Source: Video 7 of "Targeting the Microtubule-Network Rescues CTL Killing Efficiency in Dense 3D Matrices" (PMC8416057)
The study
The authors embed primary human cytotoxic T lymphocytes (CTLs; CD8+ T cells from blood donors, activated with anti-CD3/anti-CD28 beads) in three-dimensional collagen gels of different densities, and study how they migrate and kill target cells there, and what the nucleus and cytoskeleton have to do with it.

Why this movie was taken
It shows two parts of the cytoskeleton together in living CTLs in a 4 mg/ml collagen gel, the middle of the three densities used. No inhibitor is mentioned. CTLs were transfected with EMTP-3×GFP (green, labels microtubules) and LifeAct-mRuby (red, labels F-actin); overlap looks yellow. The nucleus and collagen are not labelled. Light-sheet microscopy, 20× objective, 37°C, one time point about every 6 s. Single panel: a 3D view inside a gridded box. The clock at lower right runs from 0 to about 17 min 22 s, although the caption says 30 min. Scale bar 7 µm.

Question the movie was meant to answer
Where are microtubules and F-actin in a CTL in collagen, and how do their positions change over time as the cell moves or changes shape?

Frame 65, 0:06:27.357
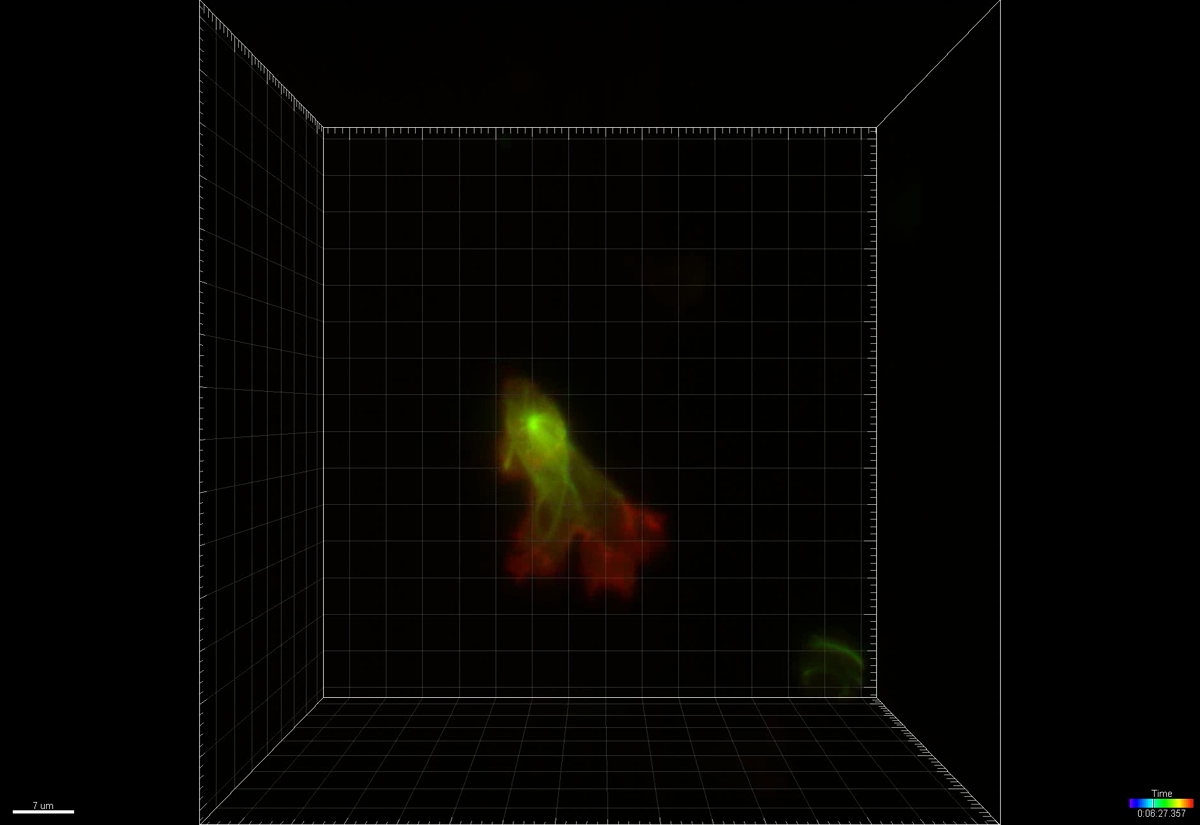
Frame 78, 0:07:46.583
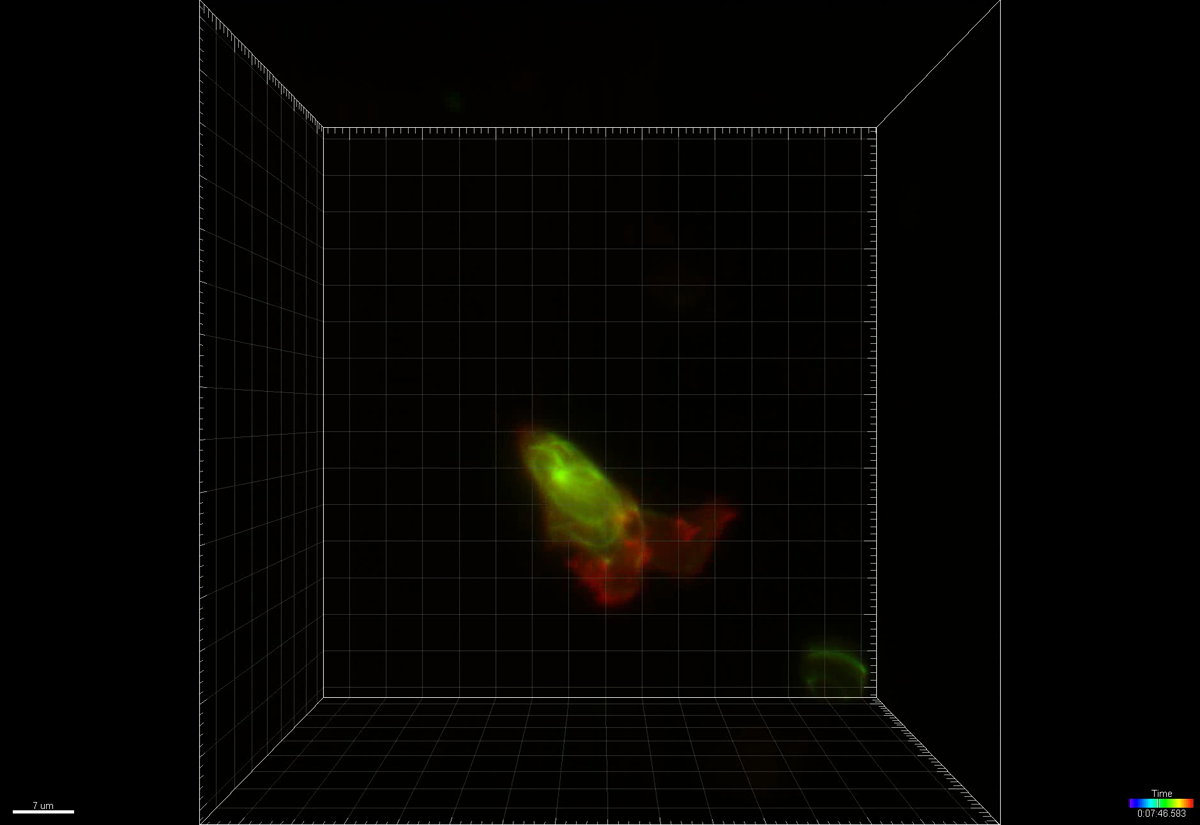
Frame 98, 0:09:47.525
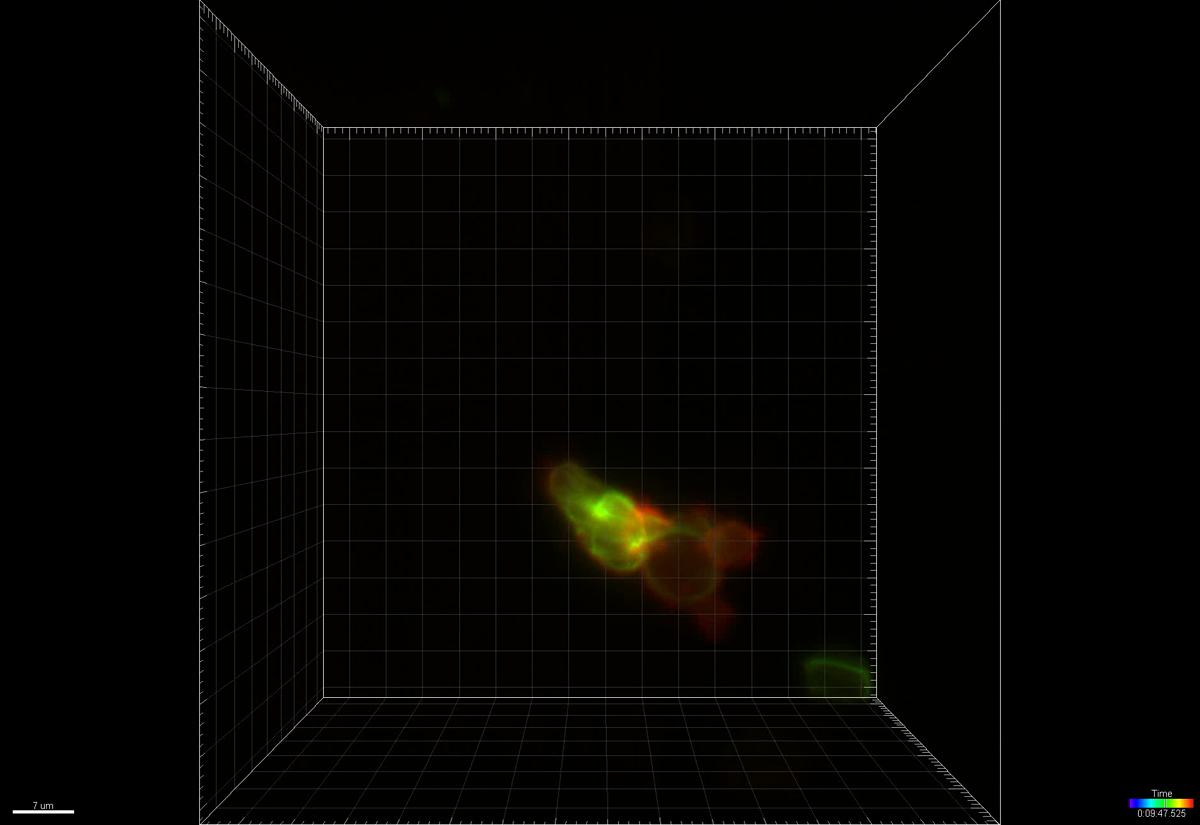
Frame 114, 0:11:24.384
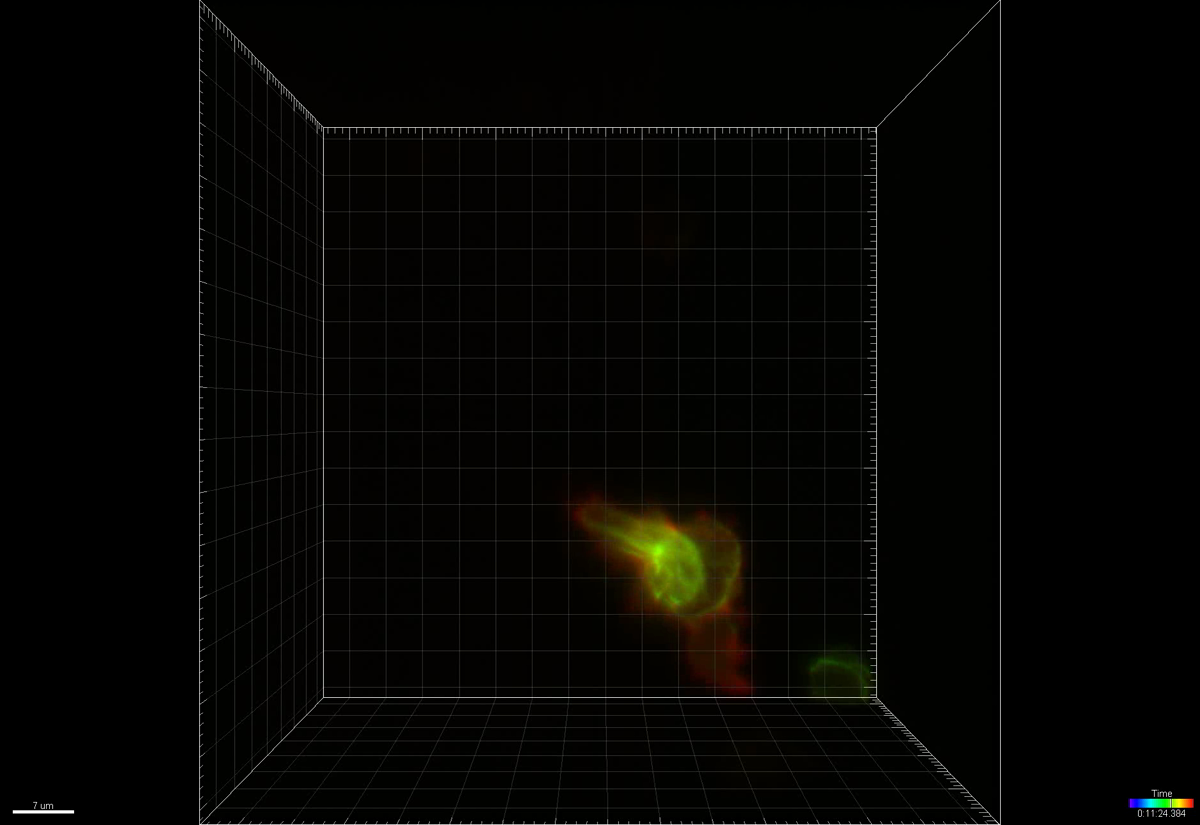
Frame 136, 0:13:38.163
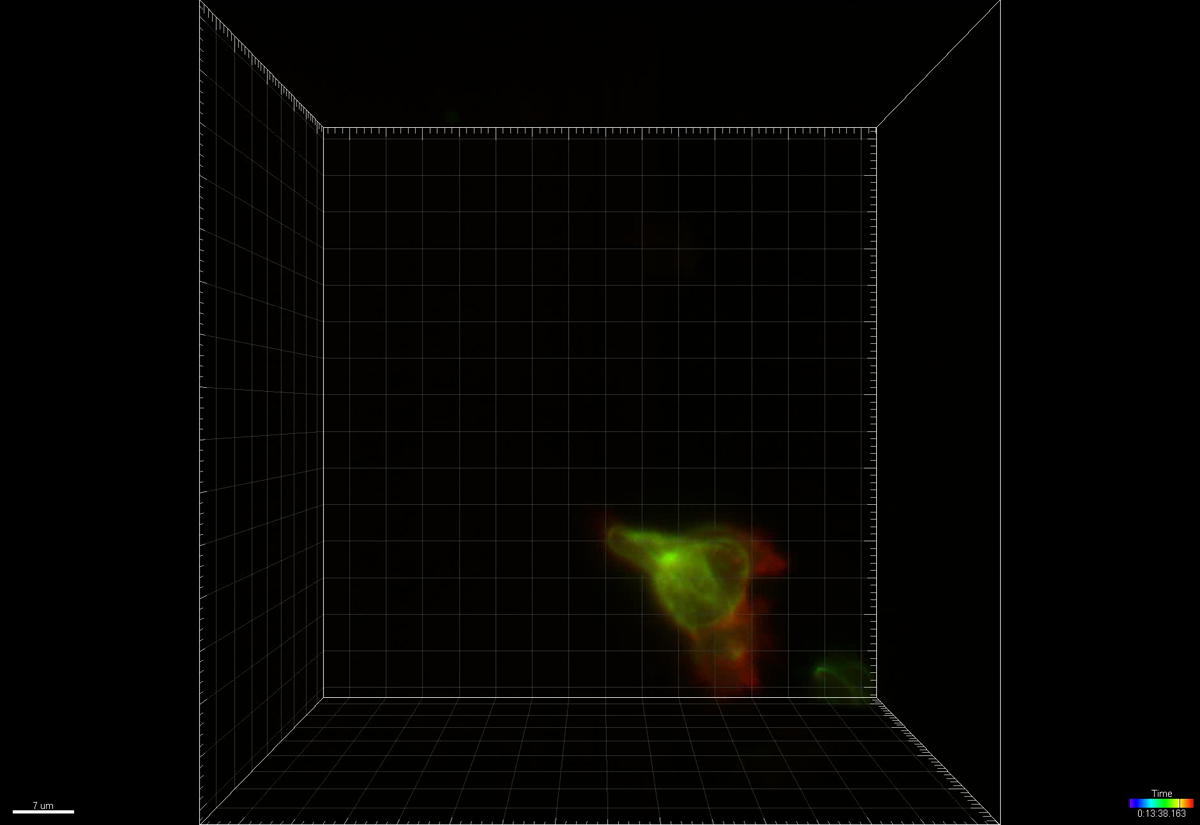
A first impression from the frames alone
A LifeAct-bright collar forms well before the microtubule cage passes, stays almost fixed while the cell moves, and dims once the cage slips through abruptly. Seen: LifeAct-bright patches sit at the body/front junction from about frame 78, and the neck shifts by less than 2 µm while the probable centrosome advances about 6 µm. Around frame 109 the network is an hourglass. The EMTP share beyond the neck then rises from about half to three-quarters in 18 s, and neck actin falls by about half within 36 s (values from the notes). Known: confined dendritic cells can use a central actin pool to push surroundings apart (PMC12307229), and actomyosin can squeeze the nucleus and cytoplasm forward. Inference: the collar may be a transient machine for passing one pore, with release triggered when the stiffest content clears it. The alternative is passive cortex folded around a tight gap, brighter only because cortex is stacked there. The timing is clear, but it is one passage in one cell.

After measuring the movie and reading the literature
Killer T cell holds actin ring while squeezing
In one filmed passage, a human killer T cell moving through collagen held a bright actin ring at one fixed spot for about four and a half minutes while its body moved past, then lost half of it within about forty seconds.

The cell puts a front through what looks like a gap in the gel and then drags its bulky body after it. Around frames 60-66 actin is bright on one part of the leading edge. At frames 67-71 a new protrusion appears beyond that patch, which becomes a ring with a dark hole, about a minute earlier than first reported. The ring moves 0.09 µm/min along the axis, the centrosome 3.3 µm/min. It is 2-3 times brighter than front or rear cortex. Such persistence is not ordinary here: of 537 fixed sites, 99% stay bright for no more than about 43 frames in a row, while ring sites reach 44-52 and fill the top seven places.

From about frame 84 a dark, microtubule-rimmed sphere grows beyond the ring. It may be the front lobe of an hourglass nucleus, but the nucleus is unlabelled. The microtubule share beyond the neck climbs slowly to 0.57 at frame 109, then to 0.78 in 18 s. Ring actin halves in about 42 s, while whole-crop red hardly changes.

Video 5, with a labelled nucleus, gives one similar passage: neck actin nearly doubles at frame 25, the nucleus enters at frame 27, and neck actin is down by frame 37 as it clears. There it peaks early and declines slowly.

Several results limit the claim. Of five nuclear-neck episodes seen by eye in Videos 5 and 6, one has a clear lasting collar, two are brief or ambiguous, one is unclear, and one has none. A second ring in Video 7 stays in place but fades before the centrosome arrives. Neck width shows no dilation. So nuclear squeezing alone does not guarantee a collar, and release on centrosome passage is one observation.

The observation is real in one cell. A confinement-induced actin ring fits best; passive folding or a bleb neck remain possible without membrane, collagen and nuclear labels. Whether the ring pushes or squeezes is untested, so 'machine' goes beyond the data.

The source paper's Figures 3 and 4 and Supplementary Figure 6 do not show it, and the passages read use this movie only to say that actin is cortical. Dendritic cells are known to build actin at constrictions during nuclear passage and ahead of the nucleus. What is left is the timing in a human killer T cell: a small new case of a known kind.

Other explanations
(1) Passive cortex folded round a gap, about 20%. For: green also peaks at f104-110, so material is stacked there. Against: the ring is bright (p95 98-129) at f68-72 with green only 19-22, before bulk enters. Needed test, a membrane marker, cannot be run.
(2) Bleb or protrusion neck, or a leftover leading-edge patch held by adhesion, about 15%. For: it descends from a leading-edge patch as a new lobe emerges, and one nuclear neck in Video 6 has no collar, so nuclear squeezing alone is not sufficient. Against: it strengthens for 4 min, and its loss is timed to body passage.
(3) Bleed-through from the centrosome, under 3% as the whole cause: the ring starts about 15 µm from it with R/G far above 0.4. It inflates raw red at f104-111; corrected red still halves.
(4) Bleaching or focus loss, under 3%: front and rear red do not fall with the collar.
Pushing machine versus myosin squeezing: not separable.

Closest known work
Nearest, PMC4796365 (passages read): mouse dendritic cells gather Arp2/3-dependent actin round the nucleus inside constrictions, limited to the constriction and to the time of nuclear deformation; also seen in 3 mg/ml collagen. Same: place-locked, transient. Different: actin before nuclear entry was never seen in 88 passing cells; here it precedes the bulk.
PMC12307229 (passages read): dendritic cells form a central actin pool ahead of the nucleus that pushes outward and transiently dilates a path. Same: actin ahead of the nucleus. Different: DCs, MTOC often in front; here the centrosome trails.
PMC12889812 (passages read): confinement-induced central actin in neutrophils; it states that dendritic cells and T cells use DOCK8-dependent actin to dilate a path (that T-cell work was not opened).
PMC8253594, PMC10635396 (not opened; abstracts): actin regulation at bleb necks.
Left as new: the timing in one human CTL, from leading-edge patch to ring to loss as the trailing centrosome clears. Classical lymphocyte 'constriction rings' are recalled from memory; search found no open paper.

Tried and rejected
Bleed-through, bleaching, saturation and frozen frames as causes: rejected. Chance persistence of a bright spot: rejected by the site null test. Neck widening as a test of pushing: flat 10-11 µm over f88-111, uninformative. The f106-107 centrosome jump as a 'snap': rejected as probable peak switching. Collar-tracker positions after f112: ignored, as they follow residual cortex. Release timed to centrosome passage as a general rule: came out against; the second ring (p95 about 70, then 104 at f153, 58 at f167; centroid within about 1 µm over f147-167) fades while the centrosome is still approaching. A collar at every nuclear neck: came out against (Video 6 f51-57).

